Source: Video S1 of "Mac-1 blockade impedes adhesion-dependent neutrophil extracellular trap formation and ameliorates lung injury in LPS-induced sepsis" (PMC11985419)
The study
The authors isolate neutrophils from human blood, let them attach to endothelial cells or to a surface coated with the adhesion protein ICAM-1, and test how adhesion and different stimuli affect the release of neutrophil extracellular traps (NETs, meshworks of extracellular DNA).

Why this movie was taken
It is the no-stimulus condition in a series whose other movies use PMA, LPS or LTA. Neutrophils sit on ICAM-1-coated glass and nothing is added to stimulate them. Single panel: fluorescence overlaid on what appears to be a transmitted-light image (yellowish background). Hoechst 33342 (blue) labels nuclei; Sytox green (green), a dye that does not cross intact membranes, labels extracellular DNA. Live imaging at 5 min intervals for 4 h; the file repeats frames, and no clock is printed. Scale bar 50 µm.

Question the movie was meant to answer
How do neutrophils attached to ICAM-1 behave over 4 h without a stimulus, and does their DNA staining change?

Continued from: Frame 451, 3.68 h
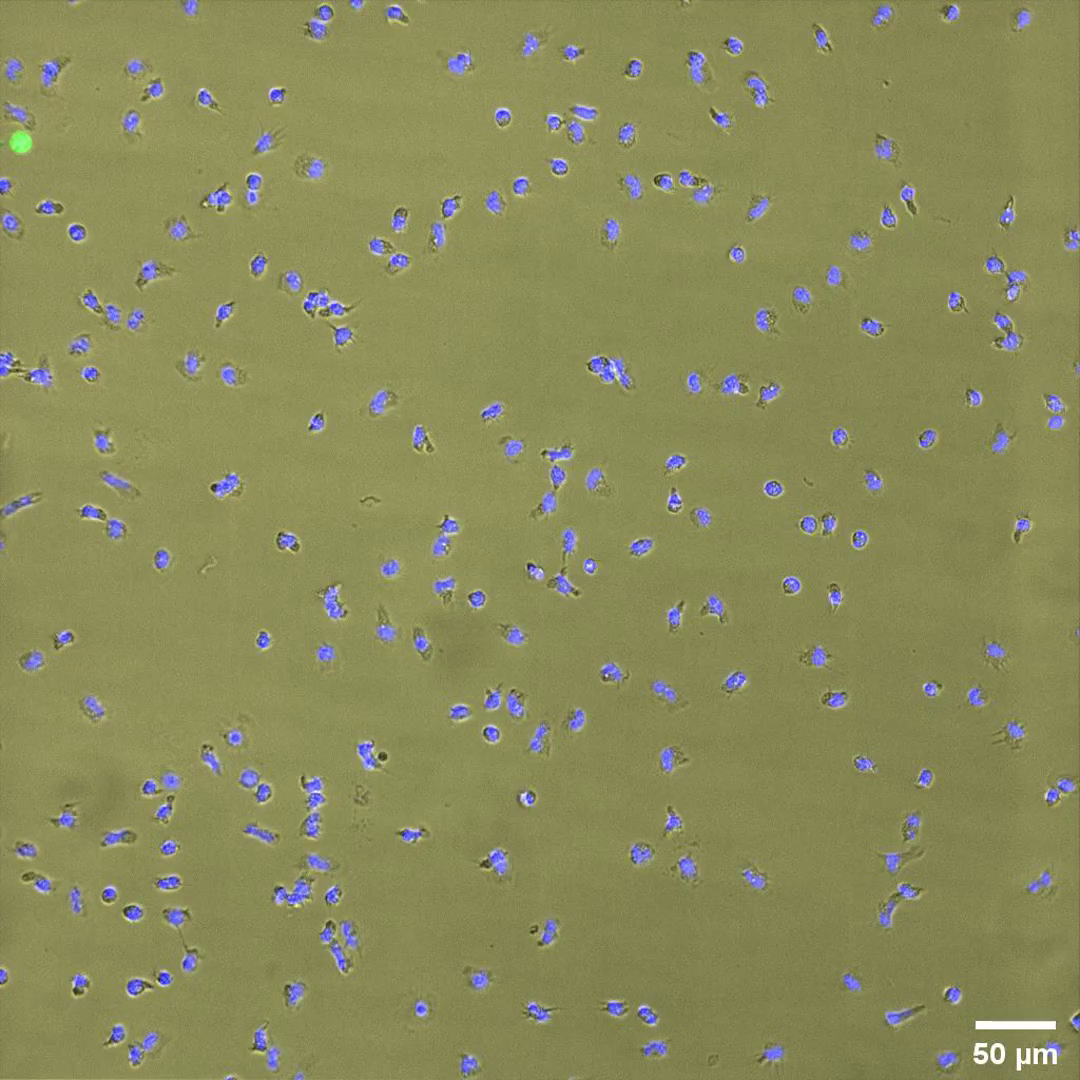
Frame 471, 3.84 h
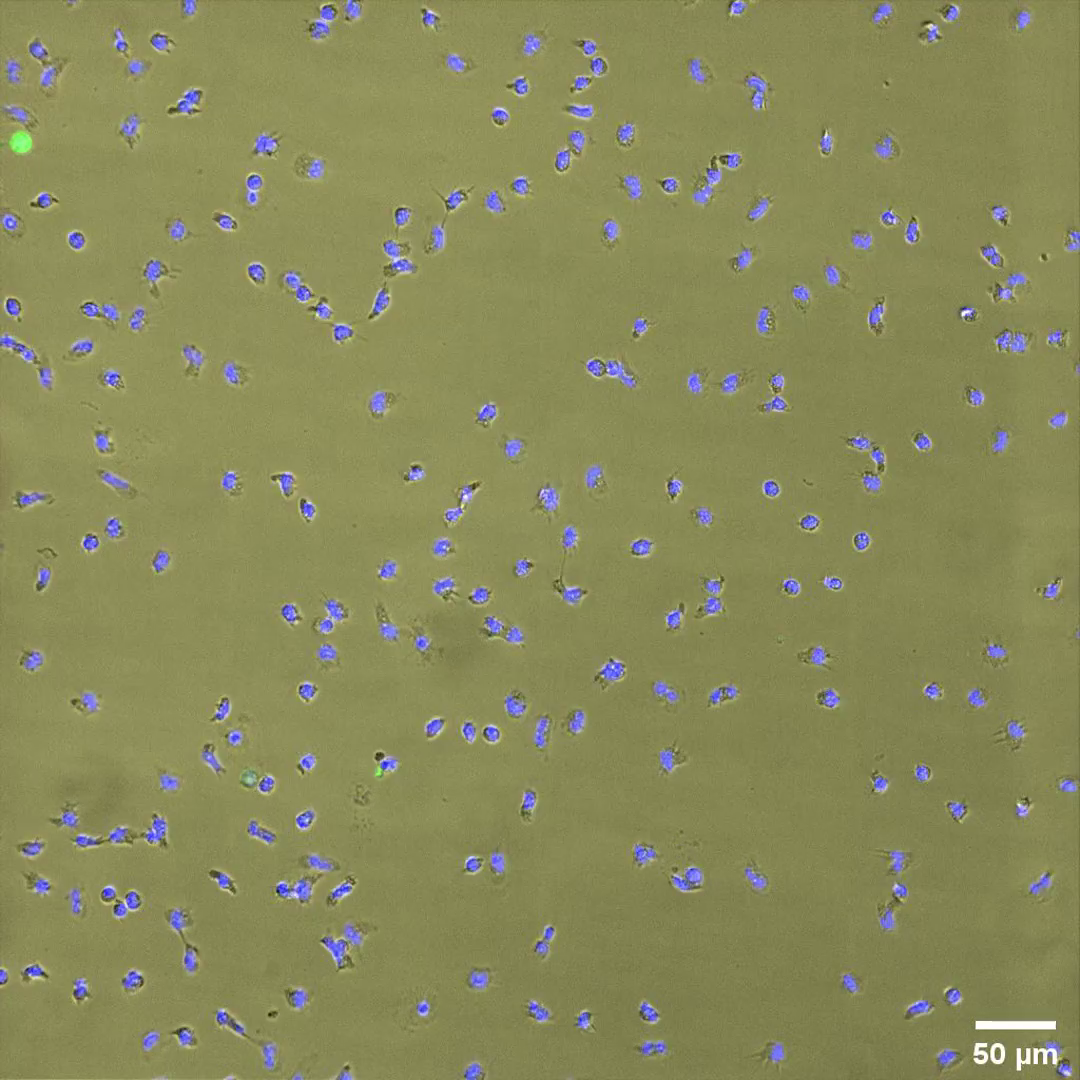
A second neutrophil is now losing its membrane barrier. In the lower left, the cell whose nucleus had swollen and paled dims in Hoechst and gains a weak Sytox signal within about 5 min, and by the end Sytox is clearer. Sytox entering the nucleus and competing with or quenching Hoechst could explain the dimming. Its DNA stays roughly 11–12 µm wide, while the neighbour touching it remains intact. Lysis or early NET release could both begin this way after nuclear swelling.

A third cell probably fails too. Beside the first veil site, Sytox appears next to the crawler that carried the condensed neutrophil, first as a pale edge, then as small irregular spots between the unstained body and the crawler's Hoechst-stained nucleus. The round Hoechst body it carried can no longer be picked out, so the spots are probably that neutrophil's DNA; a leak from the crawler is possible. They form no cloud.

Below and right of centre, a crawler has reached the cell with the branched fibres and wraps around its round nucleus, shifting it off its old site while small remnants stay.

The first Sytox-positive cell is unchanged. Most neutrophils remain intact and motile, and the tether below centre holds at about 25 µm. Late membrane failure is therefore sporadic.

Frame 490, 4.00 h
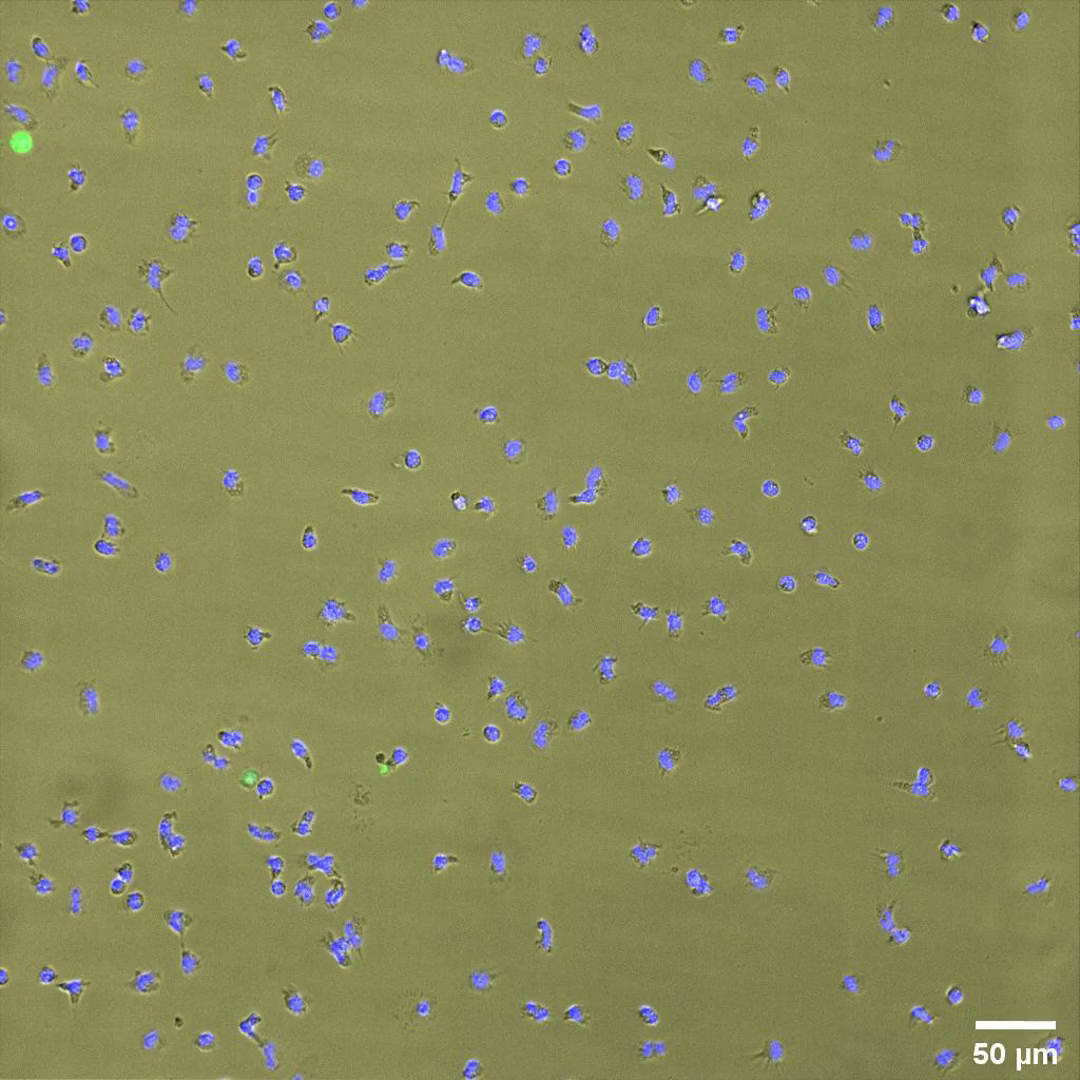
A second neutrophil's membrane failure is now well supported. In the lower left, its Sytox signal more than doubles in about 5 min and gains a brighter spot, Hoechst is almost gone, and its DNA still spans about 12 µm at most. Because the nucleus swelled before dye entered, early NET formation is possible; with no spreading DNA, lysis after nuclear swelling explains it equally well.

The crawler near the unstained body is probably intact. Its Hoechst-stained nucleus moved several micrometres away while the Sytox spots stayed with that body, so the DNA belongs to something it had been carrying, most likely the condensed neutrophil from the first veil site. A crawler now also covers a second compact nucleus in the lower left, beside the Sytox-positive cell.

Most neutrophils keep migrating: the tether below centre has released, while the one in the lower left holds; chains are breaking up, and an upper crawler stretches a strand to its neighbour. Two of about 220 cells are clearly Sytox-positive at 4 h, and a third has probably left its DNA on the unstained body. In this field, adherent neutrophils therefore stay motile with rare membrane failure and no detectable NET cloud.

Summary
Human neutrophils bind ICAM-1 through β2 integrins, known from other work, and move by balancing protrusion, adhesion and rear release. At 0 h they are intact, some spread and some round, with contained Hoechst-stained nuclei. By 0.16 h some crawl with long tails; others stay anchored and rework their edges. To the end, crawlers repeatedly meet, overlap and leave neighbours, usually within minutes, while a few tethers hold for longer, one for over an hour. Groups form and disperse, which suits chance encounters better than lasting attraction.

A few stationary cells follow another course. From about 0.8 h in one, and between 2 and 3 h in at least five others, lobed or elongated nuclei draw together into compact round bodies of about 7 µm. Two of these cells spread thin veils from about 2.4 h. Crawlers dislodge one by 2.9 h and move it away, leaving anucleate patches.

Membrane failure is rare. One cell takes up Sytox from about 1.9 h and a second from about 3.8 h; a third, the dislodged cell, is probable at 3.8 h. Most neutrophils remain intact, and many are still motile at 4 h.

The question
Without an added stimulus, neutrophils on ICAM-1 stay adherent, crawl, reshape and exchange contacts for 4 h, with very little change in DNA staining. No Sytox signal appears at 0 or 1.06 h; one cell is faintly positive by 2 h and saturates the display by about 2.7 h. At 4.00 h two cells are clearly positive among about 220, plus small Sytox spots that are probably DNA of a third. None forms a spreading cloud. Measured the same way, Sytox-positive bodies are about 16 and 10 µm wide here, typically about 22 µm in this series' PMA movie, where chromatin first fills the cells, and about 15 µm in the LPS movie.

The movie answers this clearly for one field, but only partly in general. It cannot isolate the effect of ICAM-1 without another surface, faint DNA strands could be missed, and the round bodies could be lysis or NET formation that stopped before release.

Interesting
1. Nuclear change precedes Sytox entry by hours. The second positive cell can be followed at one place: its nucleus is round from about 0.8 h, loses its dense core and reaches about 11 µm at 3.6–3.7 h, then admits Sytox at 3.8 h. Swelling inside an intact cell is known from NET formation (PMC6138659), but long condensation first is more like apoptosis followed by lysis. I am confident of the order, not of the cause. Use caspase, annexin V and citrullinated-histone markers.

2. Crawlers may clear failing neighbours. They displace one condensed cell at 2.9 h, carry its nucleus beside them until about 3.7 h, and Sytox-positive DNA then appears there; another condensed cell is wrapped at 3.8–3.9 h. Neutrophils can take up dying neutrophils in other settings (PMC10787834). Confidence is moderate for transport and low for uptake. Use membrane dyes and confocal sections.

3. Spread neutrophils leave membrane-like patches and fibres without Hoechst or Sytox signal (2.9–4.0 h). They are probably remnants whose adhesions outlasted the pull on them. I am fairly sure they are not DNA, less sure what they contain. Use integrin dyes, DNase, and blocking antibodies to LFA-1 and Mac-1.

